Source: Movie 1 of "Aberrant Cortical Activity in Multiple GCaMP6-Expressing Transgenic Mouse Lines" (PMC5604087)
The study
The authors compare cortical activity across transgenic mouse lines expressing GCaMP6 calcium sensors, using local field potential recordings and widefield and two-photon imaging, to check whether the tool itself affects the brain.

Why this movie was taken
It is an example widefield recording from one Emx1-Cre;Camk2a-tTA;Ai93 mouse, a genotype that expresses GCaMP6f in excitatory neurons. The dorsal brain surface was imaged through the intact, cleared skull (method: 35 Hz, 470-nm light). A: map of fluorescence change (df/f; colour bar -0.25 to 0.25, red to yellow above zero, blue to cyan below), with four coloured dots marking sampled pixels. B: top, velocity of a rubber wheel under the forepaws; below, df/f traces from the four pixels in matching colours, from 15 s before to 15 s after the current frame (dashed line at 0). Red points, when present, mark peaks flagged by the authors' event detection. C: two videos of the mouse, with an eye close-up inset. Plays at half real speed; no running clock or scale bar.

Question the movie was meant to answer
What does activity across the dorsal cortex look like over time in this mouse, and how does it compare between sites and with wheel movement?

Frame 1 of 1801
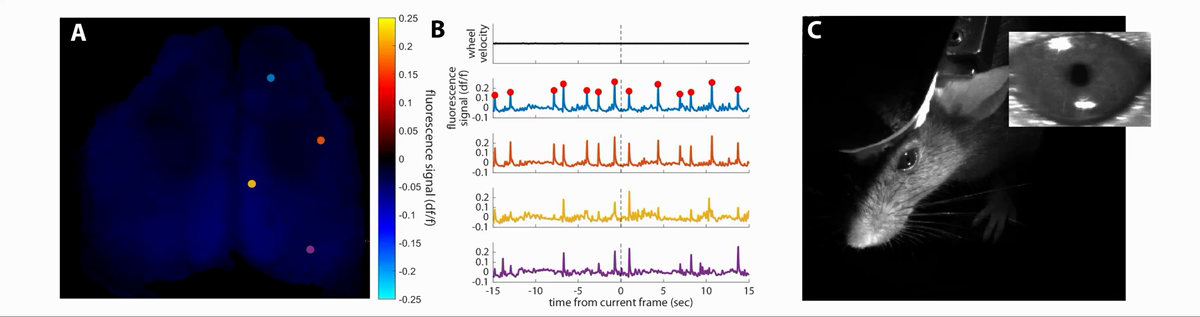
Dorsal cortex is a sheet of interconnected areas, and here its excitatory neurons carry GCaMP6f, which brightens when spiking lets calcium into the cell. Each pixel pools many cell bodies and their processes, so the map reports population activity, not single spikes. In a healthy awake mouse, such activity usually waxes and wanes and spreads among linked areas, shifting with arousal, sensation and movement. The recording asks whether this mouse's cortex behaves that way.

At this moment the cortex is in a trough between events: both hemispheres sit slightly below zero, about 0.7 s after one sharp transient and 1 s before the next. Zero here probably lies near the recording's average, so a slightly negative signal may simply be quiet cortex; reduced calcium or blood absorbing the light could add to it. The surrounding 30 s is punctuated by 13 flagged brief peaks at the frontal, probably motor, site, many reaching about 0.2 df/f. The lateral site, probably somatosensory, follows nearly all of them; the midline (probably retrosplenial) and posterolateral sites join strongly in only some, so recruitment varies. The wheel stays still throughout, so running or forepaw turning does not explain the peaks, although whisking or facial movement could. Such abrupt, large, shared events suggest unusual synchrony, possibly epileptiform, but calcium traces alone cannot establish that.

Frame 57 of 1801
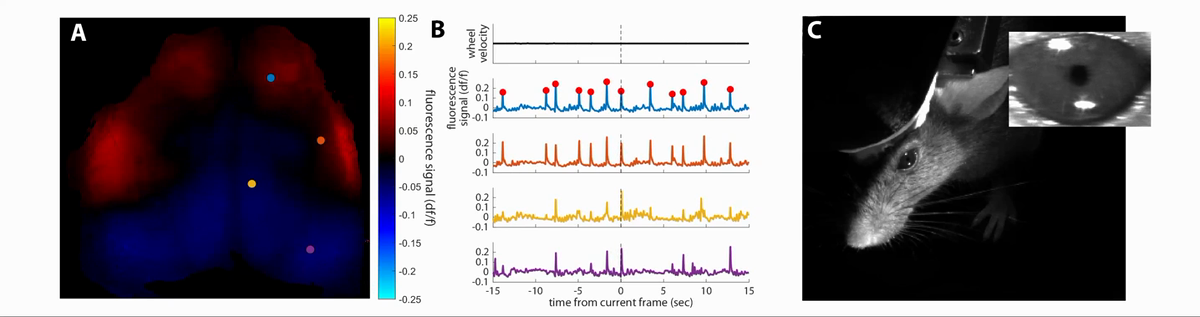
The cortex has entered the next large event, about 1 s after the last view, with frontal (probably motor) and lateral (probably somatosensory) populations lighting up in both hemispheres. Midline and posterior cortex dip below baseline at the same moment, although their traces also show tall, narrow peaks at almost this time. The areas are therefore offset by a fraction of a second. The front and sides probably lead and the posterior areas are about to join, since GCaMP6f decays too slowly for a big posterior peak to have come and gone so quickly.

In between, posterior areas (probably visual and retrosplenial) made a weaker bilateral swell that faded within about 0.2 s without a flagged frontal peak, so posterior circuits can activate separately. Bilateral symmetry fits callosal coupling or a shared subcortical drive. The posterior dip could reflect reduced firing or blood absorption. With the wheel still and no obvious change in face or pupil, the surge looks internally generated, though subtle whisking cannot be excluded.

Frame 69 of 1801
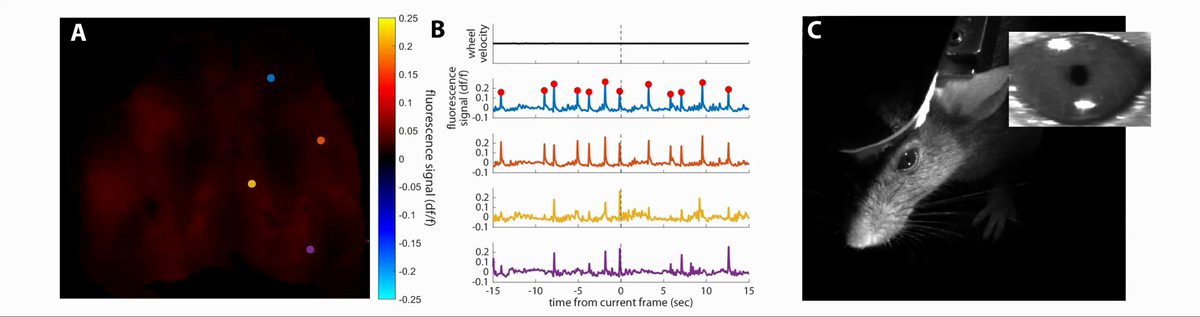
The surge has now recruited almost the entire dorsal cortex and collapsed, all within about 0.2 s. From its frontal and lateral start, activity reached midline and posterior populations in under 0.1 s, taking both hemispheres to roughly 0.12-0.25 df/f, strongest laterally. This confirms that posterior areas were about to join. Fast corticocortical and callosal excitation could carry such a spread, though a shared subcortical drive could also recruit areas in sequence.

Frontal cortex then dimmed first while retrosplenial and visual areas stayed brighter, as expected if they fired later; now only a faint residue remains. Firing probably stopped abruptly, perhaps through recruited inhibition and after-hyperpolarization. Much of the fall took only a few hundredths of a second, which weakens my earlier argument that GCaMP6f decay rules out a quick posterior peak.

The whiskers, at rest when the surge began, swept forward as it peaked, less than 0.1 s after onset, then swung back; wheel, forepaw and pupil barely changed. In other mice, stimulating motor cortex protracts both sets of whiskers within about 40-60 ms (PMC5798595), so the surge may have driven the twitch, though a shared brainstem or thalamic drive is possible. This brief, nearly cortex-wide event resembles an interictal discharge; field potential recordings would be needed to confirm it.

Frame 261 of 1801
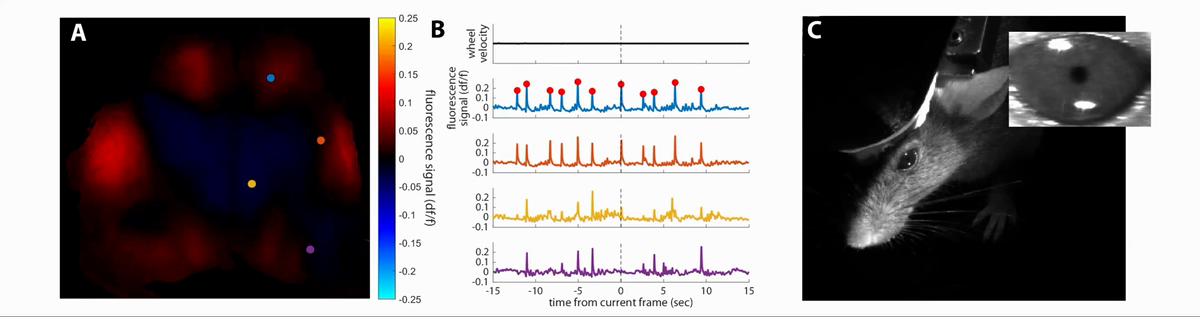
The cortex has passed through about 3.2 s of milder activity and is now in another frontal-lateral discharge. While frontal and lateral areas stayed slightly below zero after the last surge, retrosplenial populations flashed on both sides about 0.3, 0.6 and 0.9 s later. Bilateral swells then spanned midline and central cortex, with another retrosplenial-centred activation among them. All stayed below 0.1 df/f and drew no flagged frontal peak; they resemble ordinary spontaneous network activity, although some flashes lasted little more than 0.1 s, as briefly as the discharge. The whiskers twitched with several of these waves and the pupil slowly narrowed, which suggests a calm, low-arousal mouse.

Now frontal (probably motor) and lateral (probably somatosensory) patches are active in both hemispheres, with weak posterior signal and a dip between them, much as at the start of the previous surge. The front and sides may therefore be a recurrent initiation zone. This time the midline and posterolateral traces show little or no matching large peak, so the discharge probably stays regional at those sites. The wheel is still and the whiskers are at rest at this onset, so visible movement does not start the event.

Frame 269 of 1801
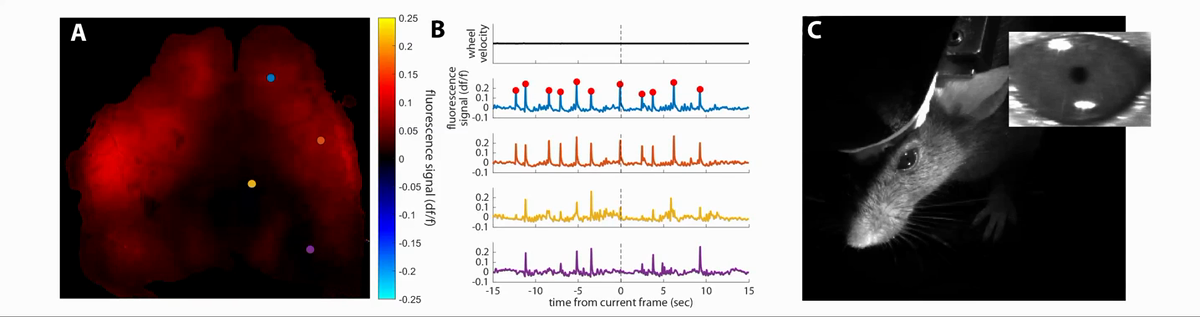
The frontal and lateral discharge has peaked and largely collapsed within about 0.13 s, without fully recruiting posterior cortex. Probable motor and somatosensory populations in both hemispheres reached roughly 0.2-0.25 df/f or more about 0.05 s after onset. Midline cortex swung from a dip to only roughly 0.1, and the posterolateral site barely responded, which supports my expectation of a mainly regional event. About 0.07 s later most of the signal was gone, so firing was probably brief, synchronous and quickly cut off; the remaining glow is strongest laterally, where the discharge was intense.

The previous surge had a smaller frontal peak (about 0.17) but much larger midline and posterior ones, so strength at the frontal site alone does not set how far a discharge spreads. The posterior network's momentary excitability or inhibition may gate it, or the shared drive may differ.

The whiskers are swinging forward now, about 0.07 s after the cortical peak, while the wheel and pupil show no obvious change. Again the calcium rise comes before the twitch, which fits an internally generated, interictal-like event with a motor output rather than a response to whisker movement.

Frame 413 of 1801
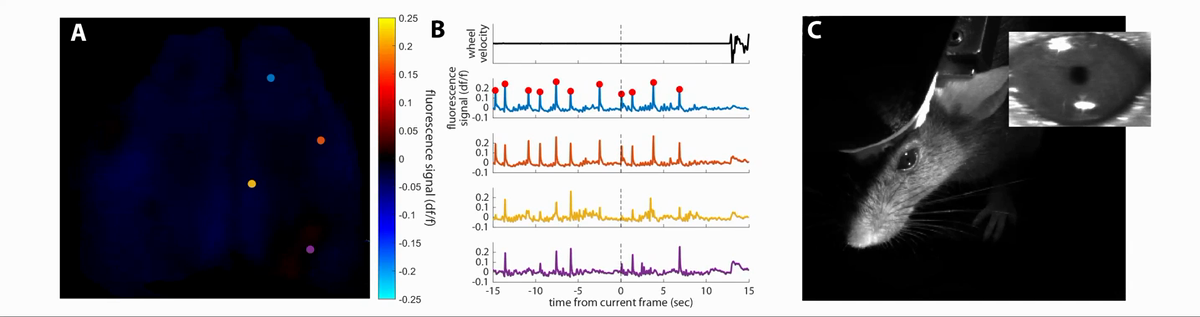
The cortex has quieted for about 2.4 s after the regional discharge and is on the verge of another. About 0.3 s after the discharge collapsed, frontal, lateral and midline populations lay slightly below baseline, as after the earlier surge, so a post-discharge dip seems to recur; inhibition or blood absorption could explain it. Posterior-lateral populations, probably visual and neighbouring association areas, then showed weak, shifting activation in both hemispheres, again without a flagged frontal peak. A brisk whisker sweep about 0.7 s before now accompanied only this weak posterior activity, so whisker movement can occur without a discharge. Now nearly all of dorsal cortex is slightly depressed, yet the next flagged frontal peak comes only about 0.1 s later, so these maps show no widespread build-up beforehand.

The traces now also reach the first wheel movement, about 13 s ahead. It accompanies a slower, sustained rise, strongest posterolaterally, probably reflecting arousal or movement-related input. This contrasts with the sharp discharges. No frontal peaks are flagged from about 7 to 15 s ahead, so the lull begins well before movement; changing brain state may suppress discharges, but one bout cannot show this.

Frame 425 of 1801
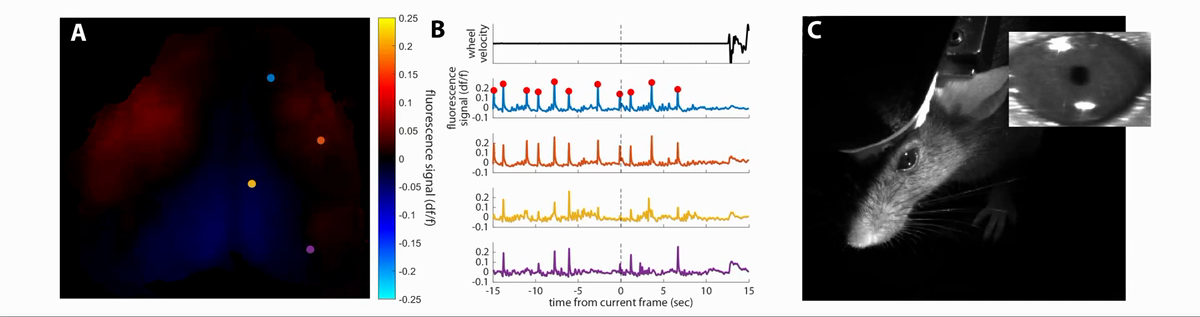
The expected discharge has come and gone within about 0.2 s, the third to begin in frontal and lateral cortex. From an almost uniformly quiet state, probable motor and somatosensory populations lit up within less than 0.1 s. They were brighter at first in the hemisphere opposite the sampled sites. Shortly afterwards both sides were strongly active, with bright central sensorimotor cortex and posterolateral cortex near 0.1 df/f. One hemisphere may therefore lead and recruit the other through the callosum, though an uneven shared drive would look similar. Retrosplenial cortex stayed near or below baseline, so spread again stopped short of the posterior midline.

Most of the signal then vanished within less than 0.1 s, leaving a weak lateral residue and a posterior dip. GCaMP6f normally decays more slowly, so abrupt cessation of firing, my earlier explanation, cannot alone account for this drop; movie timing or processing may sharpen it. The whiskers were still as the discharge began and swept forward within about 0.07 s, for the third time in three discharges. This makes a chance pairing unlikely and again puts cortical onset before the visible movement. The wheel stayed still and the pupil barely changed.

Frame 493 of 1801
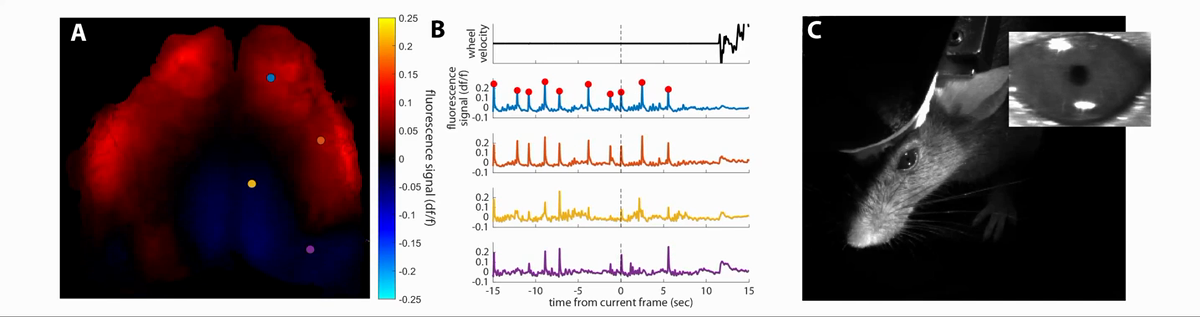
The cortex has launched a fourth frontal-lateral discharge, about 1.1 s after the third. The third left a small afterdischarge: probable motor and somatosensory populations weakly re-brightened in both hemispheres about 0.2 s after their peak. They then faded, and by about 0.6 s nearly all of cortex lay slightly below baseline. This repeats the post-discharge dip, which inhibition or blood absorption could explain.

Faint scattered activity followed, including small bilateral posterolateral patches about 0.5 s before now, which had faded well before this onset. They could be ordinary spontaneous activity, and one instance cannot make them a trigger. Frontal and lateral cortex then rose from below baseline to roughly 0.08-0.1 df/f within less than 0.1 s, now fairly evenly on both sides, so the earlier hemispheric lead is not fixed. Retrosplenial and posterior cortex still dip, but the posterolateral trace peaks near 0.2 at almost this moment, so posterior recruitment is probably imminent. The wheel is still, and the whiskers have barely moved yet.

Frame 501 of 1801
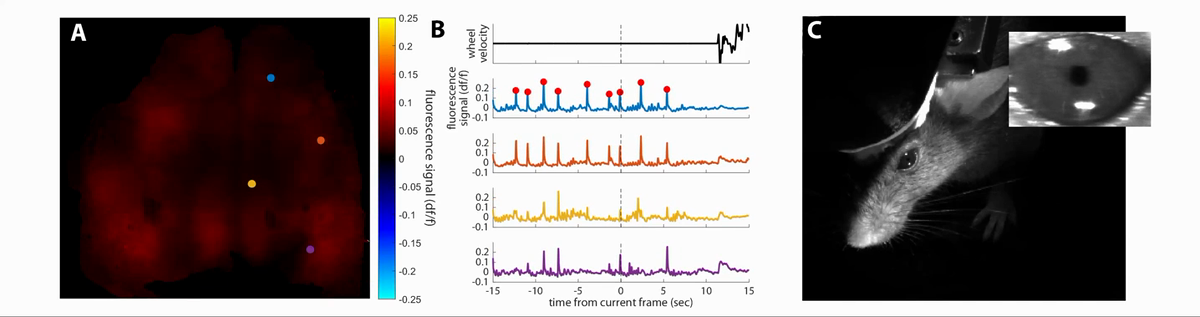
The fourth discharge has swept into posterior cortex and ended within about 0.13 s, confirming that posterolateral recruitment was imminent. About 0.05 s after the last view, retrosplenial and posterior populations had gone from a dip to activation. Posterolateral cortex, probably visual and neighbouring association areas, became the brightest region in both hemispheres, at about 0.2 df/f, while the lateral rim was already dimming. The activity peak therefore moved backward, probably through corticocortical excitation or a sequential shared drive; at 35 Hz this spans only about two camera frames, so the route cannot be resolved.

The second discharge had a stronger frontal peak but barely reached the posterolateral site, which again suggests that local posterior excitability helps gate spread.

About 0.07 s later only a weak bilateral residue remained, clearest posteriorly and in central sensorimotor cortex, consistent with later firing there. The whiskers swept forward during the posterior spread, within about 0.07 s of the frontal-lateral onset, and are already swinging back. The wheel stays still and the pupil shows no obvious change, so the event still looks interictal-like, with a facial twitch as its visible outcome.

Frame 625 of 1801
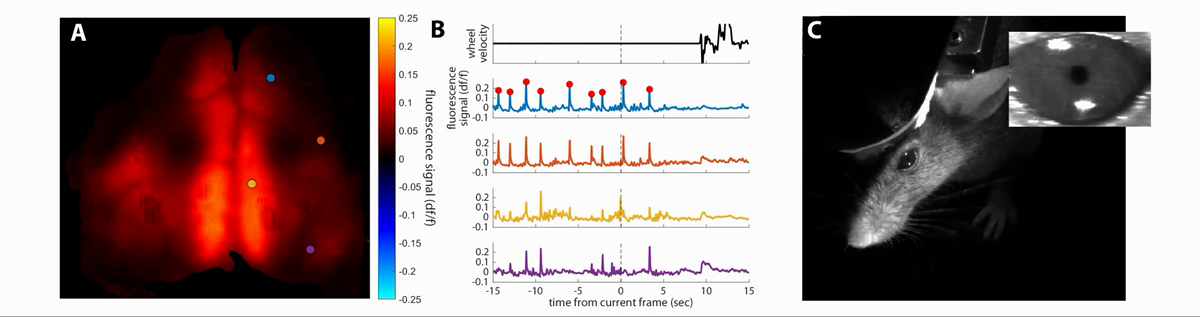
Cortex has switched to a different pattern, a strong midline activation rather than another frontal-lateral discharge. After the fourth discharge, almost all of it fell below baseline, deepest about 0.7 s later, repeating the post-discharge dip. A whisker sweep then came with a brief retrosplenial flash, and posterolateral populations, probably visual, activated in both hemispheres to about 0.1 df/f while the front stayed low. Midline and lateral patches followed, but about 0.1 s before now nearly all of cortex was below baseline again. From there retrosplenial activity ignited within about 0.07 s and is now about 0.15-0.2 df/f on both sides, continuing forward into medial frontal, probably cingulate and secondary motor, cortex.

The whiskers swept forward as it ignited, with no measurable lead on either side. In other mouse studies, retrosplenial and medial frontal areas are coupled and often co-activate, so this probably reflects that network. Stimulating posterior midline cortex can also drive whisking (PMC5798595), so cortex could be cause or companion here.

The sampled frontal and lateral sites remain near baseline. My earlier contrast between weak ordinary activity and strong discharges needs softening: an unflagged event can be this large and this abrupt. A flagged frontal peak follows in about 0.3 s, so midline activation may help trigger it, though coincidence is possible. The wheel is still.

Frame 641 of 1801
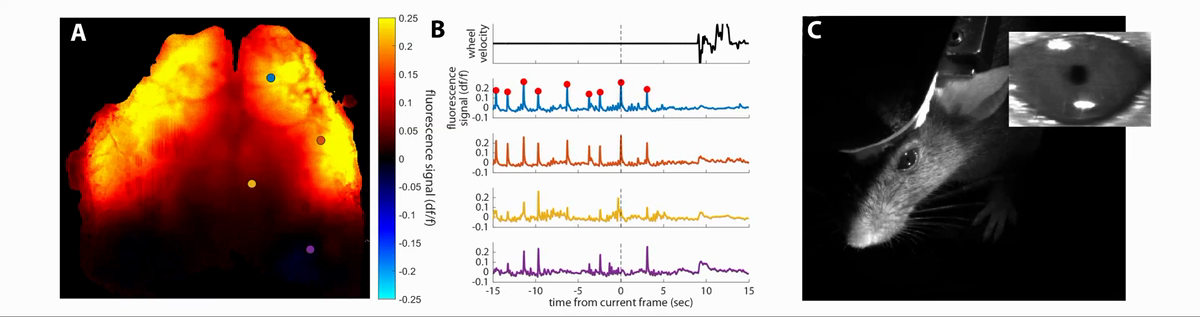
The cortex has fired its fifth frontal-lateral discharge, one of the strongest so far. The midline activation died down first: retrosplenial and medial frontal populations lost more than half their signal within about 0.07 s, then faded slowly over the next 0.13 s. Frontal and lateral cortex meanwhile stayed slightly below baseline. From that quiet state, probable motor and somatosensory populations in both hemispheres then reached or exceeded 0.25 df/f within about 0.08 s.

Activity did not visibly travel from midline to frontal cortex, which weakens my suggestion that the midline event triggered the discharge, although a delayed or subcortical effect remains possible. The frontal-lateral network more likely ignites on its own. The whiskers had not fully settled after the sweep that came with the midline activation, so this time the discharge falls within ongoing facial movement and whisker input cannot be excluded as a contributor.

Posterior cortex stays near or slightly below baseline, and the posterolateral trace shows no large matching peak, so this discharge probably remains regional. Again, a large frontal peak does not ensure spread; recent retrosplenial activity may have left posterior circuits less excitable, but that is a guess. The wheel is still.

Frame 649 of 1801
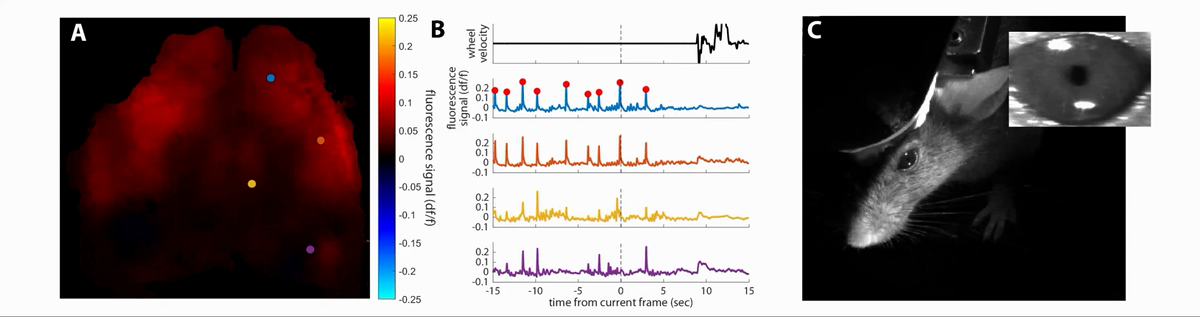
The fifth discharge has ended without recruiting posterior cortex, confirming that it stayed regional. Frontal cortex dimmed early, falling within about 0.07 s from 0.25 df/f or more to roughly 0.15, while a sensorimotor patch in the hemisphere opposite the sampled sites and lateral cortex on the sampled side still held close to 0.2. The opposite lateral rim had meanwhile lost about half its signal. By about 0.13 s all of these areas had sunk to below 0.1, with the residue strongest in the same two patches. This order fits slightly later or longer firing in parts of sensorimotor cortex than in frontal cortex, although a larger initial calcium load could also leave those patches brighter.

Retrosplenial cortex rose only faintly, and the posterolateral dip largely filled in without becoming a discharge, so any input reaching those areas probably failed to ignite them. The whiskers swept forward again as the discharge faded, within about 0.13 s of its peak.

The next flagged peak, the last before the lull, is about 3 s away and coincides with a posterolateral peak near 0.25, so posterior circuits should soon be recruitable again. The wheel stays still and the pupil essentially unchanged.

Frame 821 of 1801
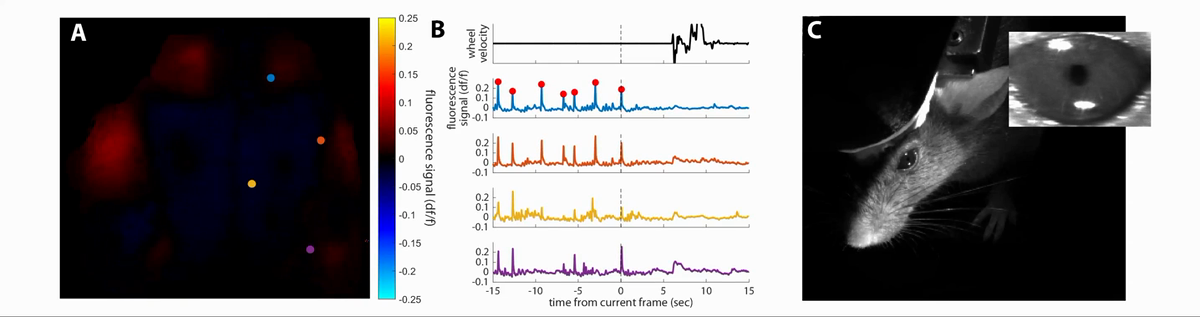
The cortex is starting its sixth frontal-lateral discharge, the last before the lull, about 3 s after the fifth. After the fifth, nearly all dorsal cortex had dropped below baseline by 0.5 s, including posterior midline areas that barely joined it. The dip therefore isn't confined to strongly active cortex, which fits widespread disfacilitation or a shared blood response better than purely local after-hyperpolarization.

Recovery began as weak patches, clearer in the hemisphere opposite the sampled sites. About 0.9 s before now came a bilateral frontal-lateral swell of about 0.05 df/f, with a whisker twitch; it drew no flagged peak and faded within about 0.2 s. The discharge-prone areas can therefore be moderately active without igniting; ignition probably needs tighter synchrony or weaker inhibition.

Frontal (probably motor) and lateral (probably somatosensory) populations are now rising, more strongly in that same opposite hemisphere. This unevenness recalls the third discharge. Central and midline cortex remain slightly depressed, but a posterolateral peak near 0.25 is almost immediate, so posterior recruitment should follow. The wheel and whiskers are still, and the pupil shows no obvious change.

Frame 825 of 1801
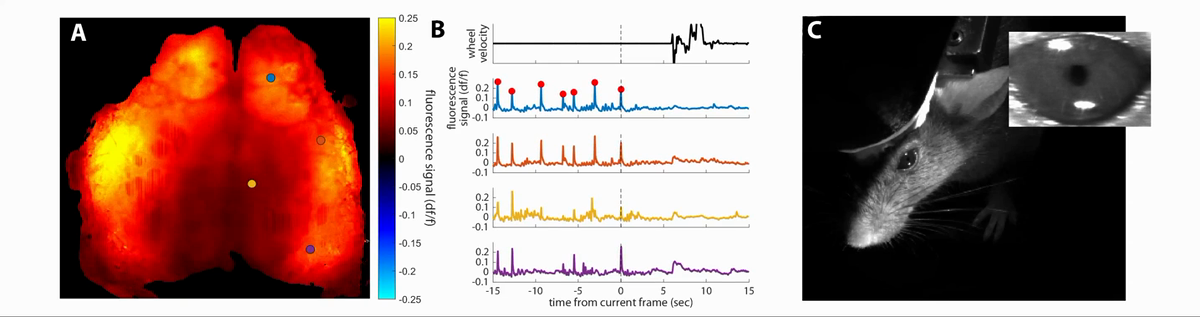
The sixth discharge has become nearly cortex-wide within about 0.07 s, with most of the rise in the first half of that interval. Probable motor and somatosensory populations are strongly active in both hemispheres, and lateral cortex opposite the sampled sites reaches about 0.25 df/f, so the hemisphere that was stronger at onset remains so. Posterolateral cortex, probably visual and neighbouring association areas, is near 0.2, confirming the expected recruitment. Retrosplenial cortex has moved from a dip to only about 0.05-0.1, so participation is broad but graded.

The posterolateral edge of the sampled hemisphere was already faintly active in the last view, which I overlooked; it may have joined at onset rather than been recruited later. At 35 Hz, this jump is too fast to separate rapid corticocortical spread from a shared drive.

The frontal peak (about 0.18) is smaller than in the regional fifth discharge, again separating frontal strength from spread. The wheel stays still until about 6 s later, and the pupil shows no obvious change, so wheel movement does not explain this discharge.

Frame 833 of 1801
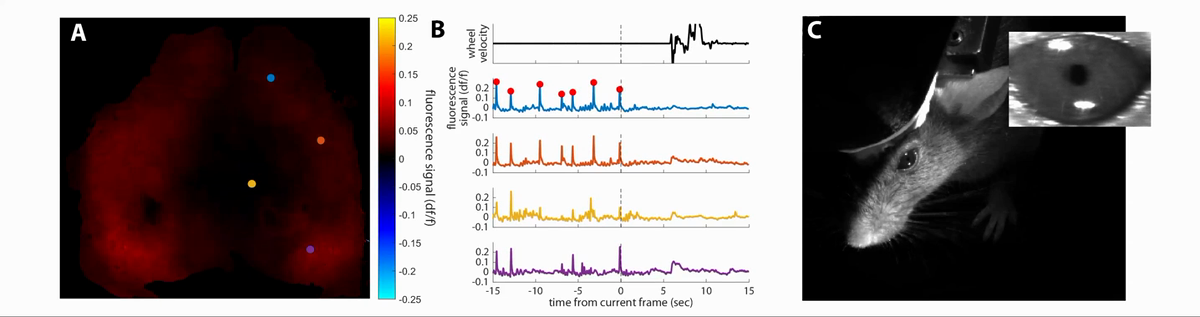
The sixth discharge has shifted its peak backward and then ended across the cortex within about 0.13 s. In the first 0.07 s, frontal populations fell to roughly 0.1 df/f and the strong lateral patch opposite the sampled sites lost about half its signal. Meanwhile posterolateral cortex, probably visual and neighbouring association areas, reached about 0.25 on both sides, and retrosplenial cortex rose to about 0.1. Posterior cortex may have joined early, as I noted, but it clearly peaked later, as in the fourth discharge. Successive corticocortical recruitment would explain this repeated order, though a shared drive with regional delays remains possible. The posterior peak is nearly symmetrical, so the early hemispheric bias did not persist.

About 0.07 s later only a faint residue remains, strongest posterolaterally where activity peaked last, while the midline is back at baseline. The whiskers, at rest through the discharge's rise, swept forward about 0.13 s after onset and are still displaced. All six discharges have now been accompanied or followed within about 0.13 s by a whisker sweep, so facial motor circuits are probably recruited each time.

No frontal peaks are flagged for the next 15 s, so the lull starts here, about 6 s before the wheel moves. The pupil shows no obvious change.

